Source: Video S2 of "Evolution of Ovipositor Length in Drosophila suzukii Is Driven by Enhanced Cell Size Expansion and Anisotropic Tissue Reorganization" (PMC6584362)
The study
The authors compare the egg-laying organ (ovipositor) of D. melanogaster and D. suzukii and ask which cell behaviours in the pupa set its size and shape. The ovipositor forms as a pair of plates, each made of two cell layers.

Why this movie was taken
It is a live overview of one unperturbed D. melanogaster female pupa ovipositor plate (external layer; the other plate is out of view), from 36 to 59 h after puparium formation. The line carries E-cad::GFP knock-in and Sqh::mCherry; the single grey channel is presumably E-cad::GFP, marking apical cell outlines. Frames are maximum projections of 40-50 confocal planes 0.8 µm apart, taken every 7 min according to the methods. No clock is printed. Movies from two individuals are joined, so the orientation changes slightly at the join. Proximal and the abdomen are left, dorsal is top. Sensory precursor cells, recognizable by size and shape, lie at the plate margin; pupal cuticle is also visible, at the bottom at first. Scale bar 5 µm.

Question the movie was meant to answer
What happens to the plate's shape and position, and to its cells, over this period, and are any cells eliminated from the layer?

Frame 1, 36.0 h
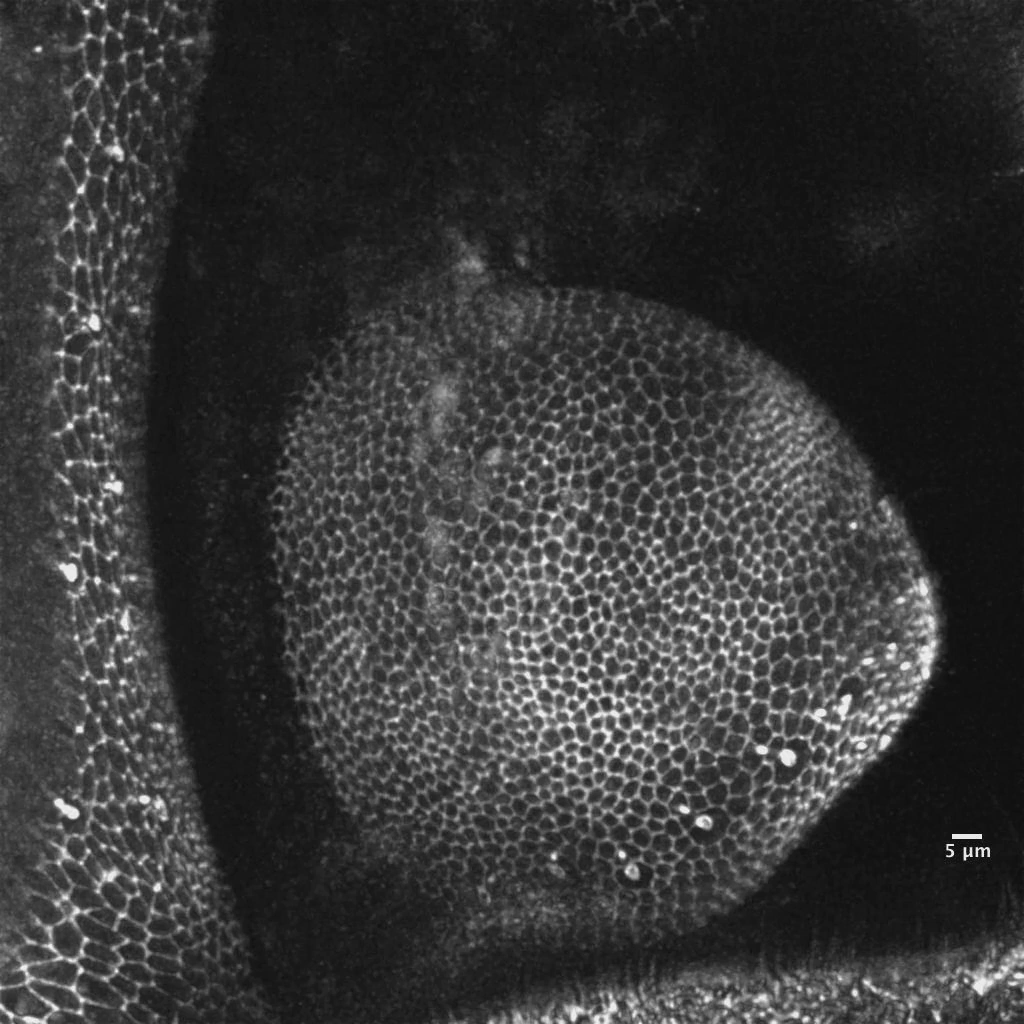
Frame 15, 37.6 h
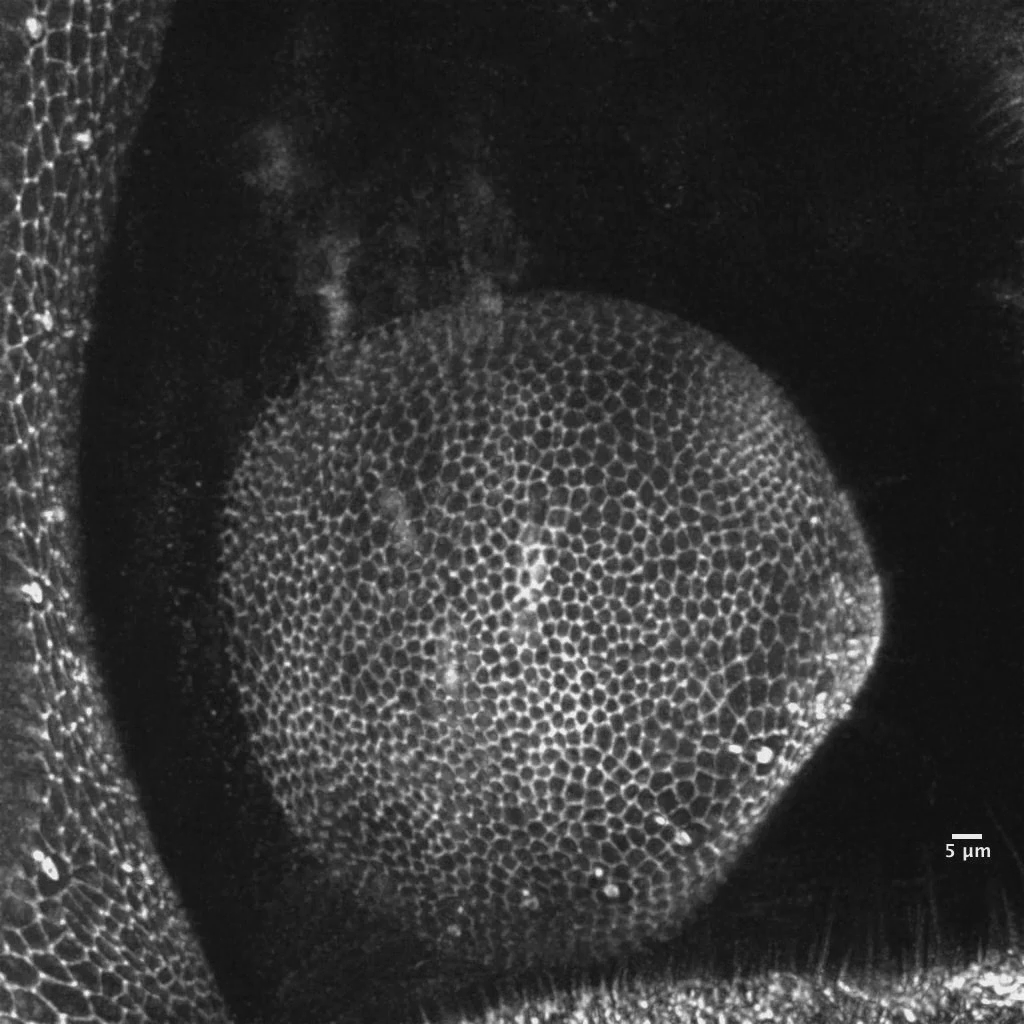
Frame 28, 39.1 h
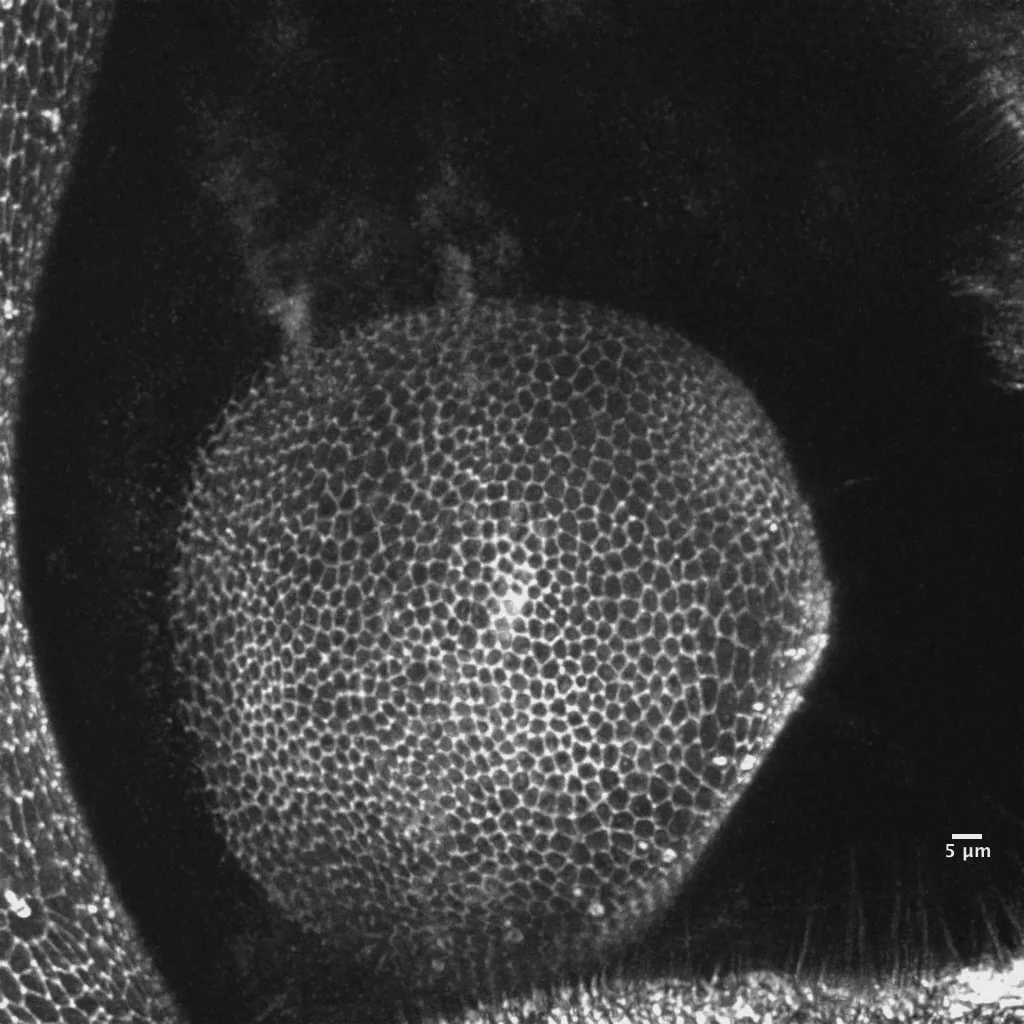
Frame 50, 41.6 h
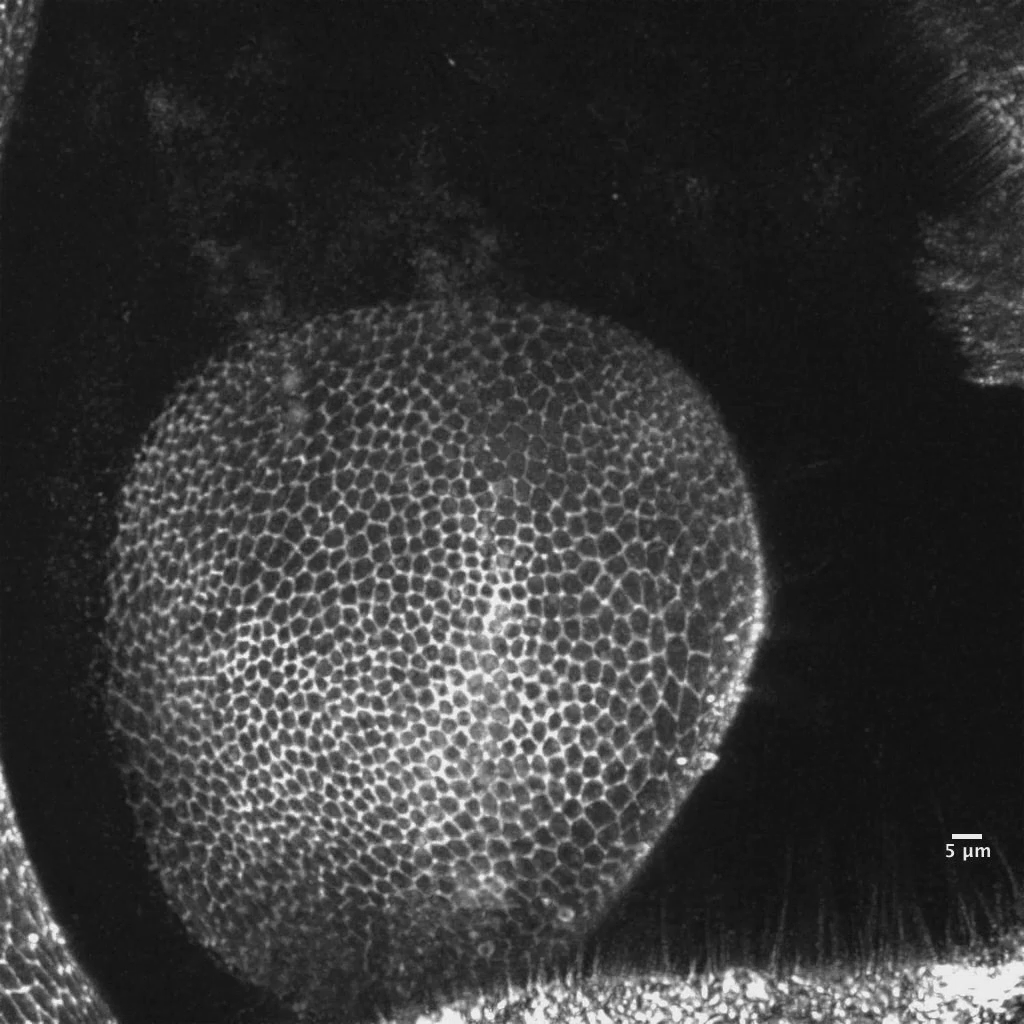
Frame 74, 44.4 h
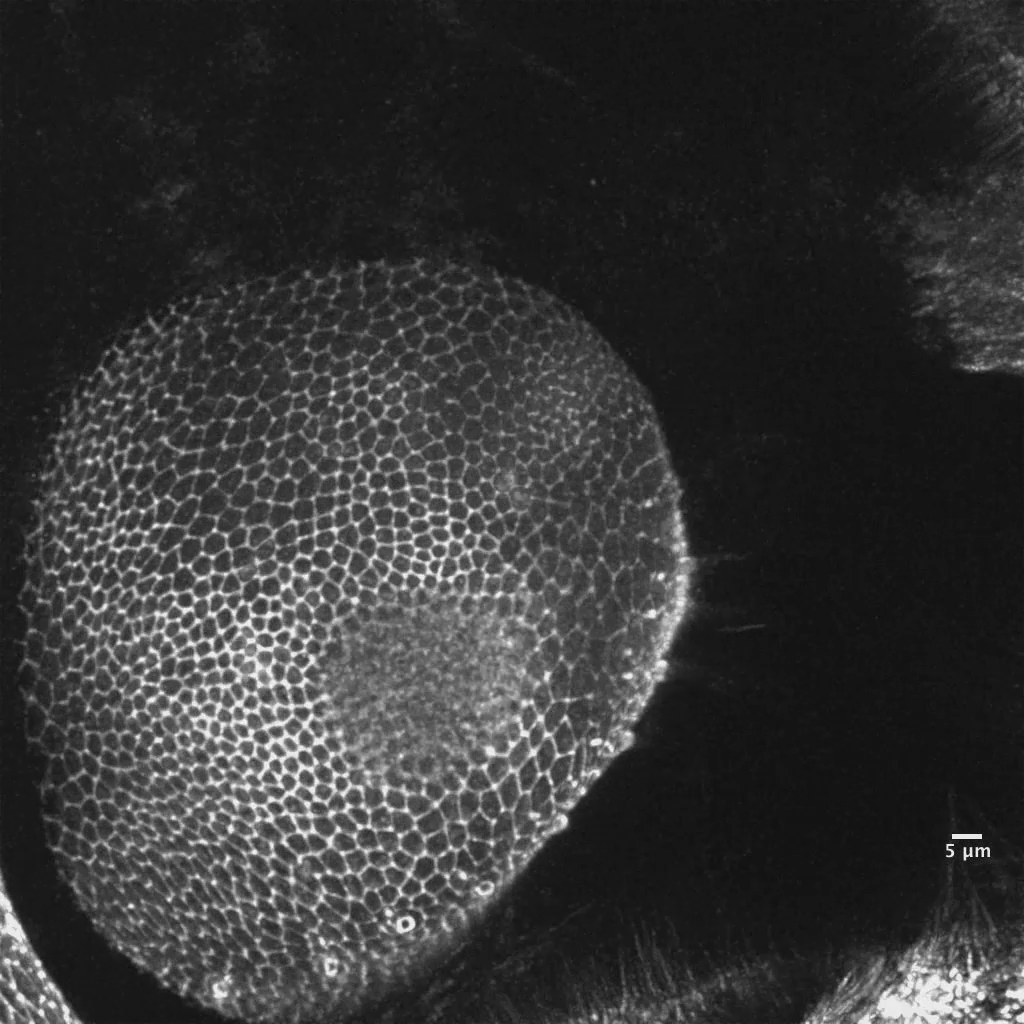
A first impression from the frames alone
Apical area follows a non-monotonic course: growth, about 30% shrinkage, then near doubling, with little neighbour exchange seen. Tracked apices in pupa 1 grow (about 7.5 to 9 µm² by 41.6 h), then the followed cells lose about 30% of their area after 45.0 h while keeping shape and neighbours. In pupa 2, followed apices rise from about 7-8 to about 15 µm² by 52.7 h. Tilt alone should make cells anisotropic, and that is not what is seen. Inference: a reversible change of cell height or tension sets plate area, with a contraction pause between two expansions. The weak point is that contraction and second expansion come from different pupae, so one individual may never do both.

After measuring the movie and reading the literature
One fly egg-laying plate shrinks after growing
In one filmed fly pupa, the cell sheet that forms the egg-laying organ grows, stalls, then shrinks by roughly a quarter to a third over about three hours while the followed cells keep their neighbours; regrowth is seen only in a second pupa, so it is unproven that one normal animal does both.

Tests that could not be run come first: no other pupa was filmed over 44-48 h, and cell height, surface tilt and myosin cannot be read from these projections. The claim therefore covers one animal.

The ovipositor plate is a domed cell sheet that should flatten and spread as the organ lengthens. I followed it by two independent methods, segmented cells and correlated image patches.

In pupa 1 the mid-plate expands about 1.33-fold and levels off from roughly 42 h. A second movie agrees: its marked clone expands 1.41-fold, then levels off. From about 44.5 h pupa 1 shrinks. Of 119 cells tracked over frames 78-104, 94% shrink, summed area falls to 0.68, and 90 of 90 scored contacts persist. Core tissue reaches 0.63, with both axes shortened. The dorsal rim does not shrink. The scale bar and nearby cuticle do not change size. Tilt contributes, but a tilt from face-on cannot shorten both axes; about 24-37% of core area is truly lost, if the dome started face-on.

Neighbour exchange is not scarce overall. It runs at 1.8-4.1% of contacts per hour at 36-42 h and falls to 0.0-0.2% during shrinkage. The paper reports 391 exchanges. The fall may not be general: the second movie still marks exchanges at 44.2 h.

Pupa 2 starts small and expands, 1.20-fold in 172 cells by frame 120 and 1.67-fold in 71 surviving patches by frame 131. One patch estimate for frames 120-134 showed no growth. Near doubling to frame 147 rests on population medians, and each pupa needs its own pixel size.

The cause is untested. Shrinkage coincides with the fastest tip retraction and with the cuticle moving away. In the pupal wing, weakening attachment to the cuticle leaves cells smaller. But here retraction also accompanies growth in both pupae, so retraction alone is not enough. Active contraction, or stress from dissection and overnight imaging, is equally open.

The paper reports expansion only. Its fixed samples jump from 36 to 48 h, so a dip could be missed; yet its 48 h mean exceeds its 36 h mean, while pupa 1 ends below its start. This counts against a normal developmental step. I found no report of the dip. Verdict: a real contraction in one pupa; normality, reversal and mechanism are unproven. The decisive test is unbroken, surface-corrected recordings of several pupae over 42-52 h with the Sqh channel.

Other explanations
1) Tilt only (about 0.09): for, the loss is anisotropic (0.87 and 0.73), the dorsal rim fans out, and the group cell axis turns from 109° to 31°, as some tilt would give. Against: both axes shorten and cells end nearly round (group aspect 1.06 to 1.07, individual 1.24 to 1.21).

2) Zoom or splice artefact (under 0.03): against, the bar stays 30 px where readable, the cuticle flap does not shrink, and frame-to-frame correlation is about 0.8 through this stretch.

3) Preparation or photodamage (about 0.4, given real contraction): for, the posterior case was removed and imaging ran overnight in oil; one animal only; the fixed series rises from 36 to 48 h. Against: smooth, plate-wide, no contact lost among 90; pupa 2 starts similarly small, 6.93 against 6.69 µm², but that is a between-animal comparison of segmented subsets.

4) Active actomyosin contraction of plate cells (about 0.25, given real contraction): cannot be told from passive slackening without the Sqh channel.

5) Cells lost or rolled out of view: cannot explain the same 119 cells shrinking.

6) Segmentation bias making exchange look low late: contacts are easier to follow late. Against: a strict, size-scaled test still falls about tenfold. Not excluded: lost tracks hide exchanges.

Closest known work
PMC6584362 (source, opened): same tissue, expansion, exchanges and traction; no contraction phase found.
PMC4574473 (Etournay 2015, passages opened), the nearest: in the pupal wing, attachment to cuticle through Dumpy holds tension, and weakening it makes the blade retract and cells smaller (about 10 against about 15 µm²). Same idea of pull setting cell area; differs in organ, earlier stage and imposed perturbation.
PMC6035286 (Diaz-de-la-Loza 2018, passages opened): rearrangement precedes isotropic expansion by flattening in wing; opposite sign of area change, 4-7 h APF.
PMC7266619 (Smith 2020, passages opened): male genital lobe cells heighten with Dumpy attachment at similar pupal ages; no area dip in the passages read.
PMC9807460, PMC12365688 (search results only, checks, not opened): apical-area changes near the sex comb.
Left as new: an unperturbed ovipositor plate, in one pupa, losing about a quarter to a third of apical area in the same cells with contacts kept.

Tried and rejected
Scale change or hidden splice in pupa 1: rejected. One pixel size for both pupae: rejected. Frame 106 as a blend: rejected. Segmentation-driven patch advection for frames 120-134 gave median 0.98 from 29 scattered points; judged unreliable, but it does not support the expansion. Raw contact counts replaced by a persistent, size-scaled test. Pure tilt rejected as sole cause, kept as contributor. A general switch-off of exchange before 44 h: withdrawn, since mmc2 still marks exchanges at 44:10. 'Retraction causes shrinkage' as a general rule: withdrawn, since retraction also accompanies growth. Could not be run: surface correction, cell height, myosin, a second pupa at 44-48 h.

